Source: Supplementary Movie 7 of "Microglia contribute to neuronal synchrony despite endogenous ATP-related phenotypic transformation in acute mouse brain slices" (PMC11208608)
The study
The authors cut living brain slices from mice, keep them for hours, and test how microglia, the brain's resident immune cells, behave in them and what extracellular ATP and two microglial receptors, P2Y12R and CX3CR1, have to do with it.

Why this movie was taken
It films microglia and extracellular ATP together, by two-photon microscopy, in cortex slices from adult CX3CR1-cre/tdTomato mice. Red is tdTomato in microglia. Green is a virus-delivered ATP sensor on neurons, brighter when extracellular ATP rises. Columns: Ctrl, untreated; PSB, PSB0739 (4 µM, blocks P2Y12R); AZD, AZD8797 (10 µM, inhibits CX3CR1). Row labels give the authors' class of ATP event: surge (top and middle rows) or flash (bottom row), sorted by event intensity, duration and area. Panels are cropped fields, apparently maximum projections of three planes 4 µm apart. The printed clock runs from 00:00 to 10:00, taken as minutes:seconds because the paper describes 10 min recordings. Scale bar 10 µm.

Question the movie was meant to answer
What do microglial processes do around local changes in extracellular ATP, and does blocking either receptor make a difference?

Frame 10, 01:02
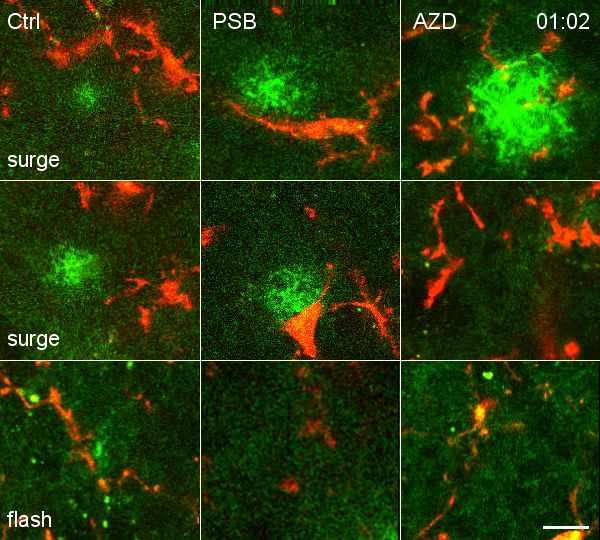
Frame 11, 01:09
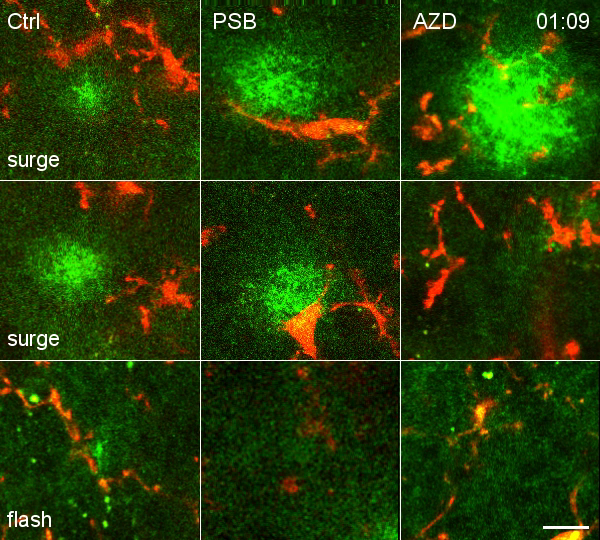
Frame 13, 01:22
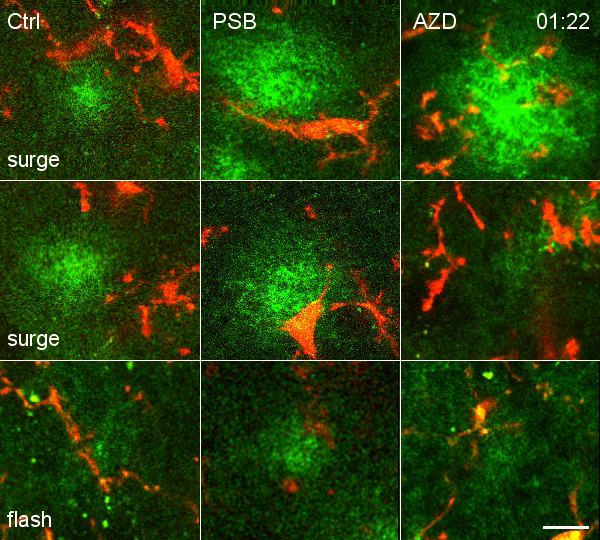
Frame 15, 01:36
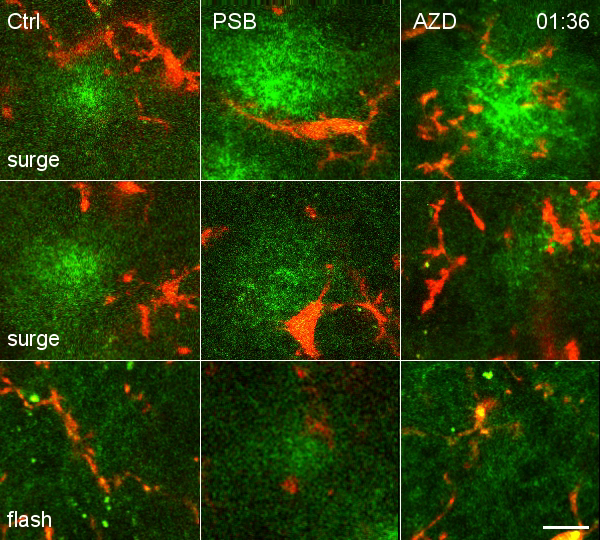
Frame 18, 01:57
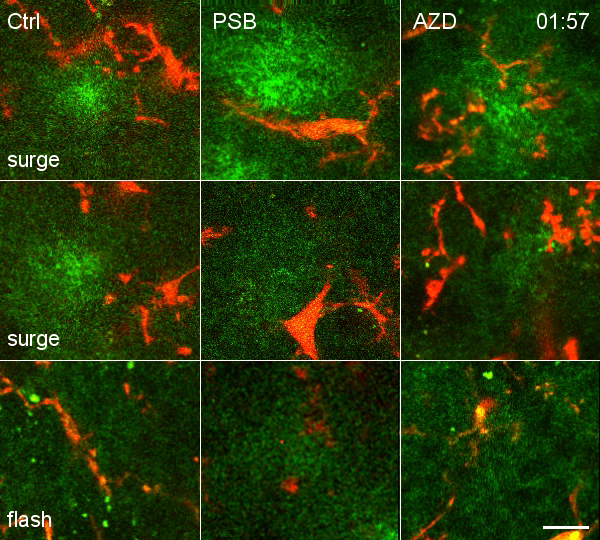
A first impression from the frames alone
One patch of tissue releases ATP repeatedly, shifts position, then returns to a site with a much larger event. Seen: a weak haze from 01:02 lies beside the right-hand arbour, a rise near 03:33-03:54 starts close to that arbour, a compact cloud at 04:01-04:29 forms nearer the field centre, weak rises follow near 05:17 and 06:26, and a far stronger cloud builds at about the same central site from 06:40. The last one grows out of a slow foot lasting about 20 s. Inference: an unstable cell that is progressively failing, or a regenerative process with a threshold, would give small precursors and then a large event. The upper PSB field also releases again in nearly the same region, so recurrence is not unique to AZD.

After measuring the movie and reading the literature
One tissue spot leaks ATP again and again
In one brain-slice field treated with a CX3CR1 blocker, a spot a few micrometres wide released ATP three times within about two and a half minutes, the last time by far the most strongly; in two drug-free movies sites also repeated more often than chance would give, but most events did not repeat and later ones were usually not larger.

In one of nine panels, the middle AZD field, ATP is released repeatedly. From 01:02 a haze lights two points on the right-hand microglial arbour. At about 03:33 one of them (B) lights again. As B fades, a compact cloud forms about 9 µm away at C, peaking at +272% near 04:15. C brightens again at 05:17 (+103%) and from about 06:19-06:26 climbs to at least +440%. The three events at C agree within about 0.8 µm, with drift of 0.5 px or less. Three corrections follow. The 06:26 rise is the foot of the big event. The big event is clipped, so its size is unknown. The upper PSB field fires again about 16 µm away, not in the same place.

The mechanism cannot be tested here: no cell marker, calcium signal, damage dye, blocker or change of laser power. The two expected consequences of a failing cell, growth and precursors, could be tested in the drug-free movies and came out against it. The later event of a same-site pair was larger in 35 of 91, and 4 of 45 large cortical events had a local event in the 100 s before, against 8 of 45 after.

Recurrence itself is supported. Movie 5 has 20 same-site pairs among 174 events against 6.9 expected, and Movie 6 has 17 against 5.1 and 54 against 18.2. The limits are real: the Movie 5 null is uniform, only 2 of its 10 panels stand out alone, Movie 6 resolves about one cell, and most events never repeat.

The best reading is a re-usable local source at C that releases in bouts of different size. An astrocyte is the likeliest source, by inference: the sensor sits on neurons, and the authors' support is unpublished. A threshold process remains possible. C takes about 14 s to go from 10 to 25% of peak, longer than at least 90% of 45 large events in Movie 5, but one example at 7 s per frame proves nothing. A microglial tip was about 5 µm from C at onset and reached the centre only as ATP fell, so contact at the margin is not excluded.

The paper measures events singly, yet Supplementary Fig. 4e plots a second rise in one ROI under the same drug without comment. Local spontaneous release near astrocytes is established. What is left is a new case of a known kind, and a caution: earlier release at a site may already have drawn processes in during the 100 s used as baseline (inference, not measured). The primary astrocyte papers were not read.

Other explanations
(a) Progressively failing cell with small precursors: about 10% at this site. The size order is 272, 103, >440%. As a rule it came out negative: the later event is larger in 8 of 20, 9 of 17 and 18 of 54 pairs (35 of 91), and 4 of 45 large cortical events had a local event in the 100 s before, against 8 of 45 after. Clipping and display scaling weaken size comparisons. No damage dye.
(b) Regenerative threshold release: about 35%. The foot then jump fits, and the source discusses ATP-induced ATP release. By the measure used in Movie 5 (10 to 25% of peak) C takes about 14 s (from the trace), while 45 large events take 0 s at the 75th percentile, 4 s at the 90th and 56 s at most. So C is unusual but not unique, and 4-7 s sampling cannot show a threshold.
(c) Several neighbouring cells: 40-50% for A/B versus C; unlikely for the repeats at C.
(d) Microglial contact triggers release: about 15%. A bulbous tip lay about 5 µm from C when the big event began (visual estimate), so contact with the cloud margin is not excluded; red at C itself climbs from 48 to about 200 only over frames 76-84 as the signal falls.
(e) Laser damage: about 10%, not testable; Movie 6 (epifluorescence, low magnification) also shows repeats.
(f) Drift, splice or focus artefact: drift and repeated frames excluded by measurement, focus by the stable surroundings only; clipping hides the true peak.

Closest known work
Nearest opened: PMC11208608 (the source). Same movie, sustained focal ATP events; Supplementary Fig. 4e already plots one repeat in a ROI. Left as new: counts of same-site repeats against chance, the absence of growth, and this one small-then-large sequence.
PMC10830686 (review, opened): summarises Hatashita 2023 (diverse spontaneous ATP events near astrocytes, mostly calcium-independent, exocytosis and volume-regulated channels suggested), Wu 2022 (local events about 10 µm wide after LPS in vivo) and cites Chen 2022. Same kind of event; the passages read say nothing on recurrence by site. Those three primary papers were not found in the search and not read, and may describe recurrence.
PMC5595839 (abstract only): light-driven autocrine ATP/ADP amplification in astrocytes; related to the regenerative idea, but evoked.

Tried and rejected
Escalation as a rule: tested and rejected (35 of 91 later-larger; 4 of 45 with a precursor). First event pairing in Movie 5 counted the printed clock as 177 repeats; masked and rerun. Single Movie 5 panels: only cortex 1-2 h (8 vs 2.6, p=0.008) and 4-5 h (4 vs 0.56, p=0.004) stand out, uncorrected; hippocampus 0-1 h and 4-5 h and cortex 0-1 h had none. Not run: density-preserving null for Movie 5, the injured panels of Movie 6, a quiet-frame control for texture at B. PSB recurrence as a second example: rejected (about 16 µm apart). Onset near 01:02 across the Movie 7 panels looks like editorial alignment, so timing shared between panels is not used. Size comparisons rest on compressed, display-scaled and sometimes clipped grey values.

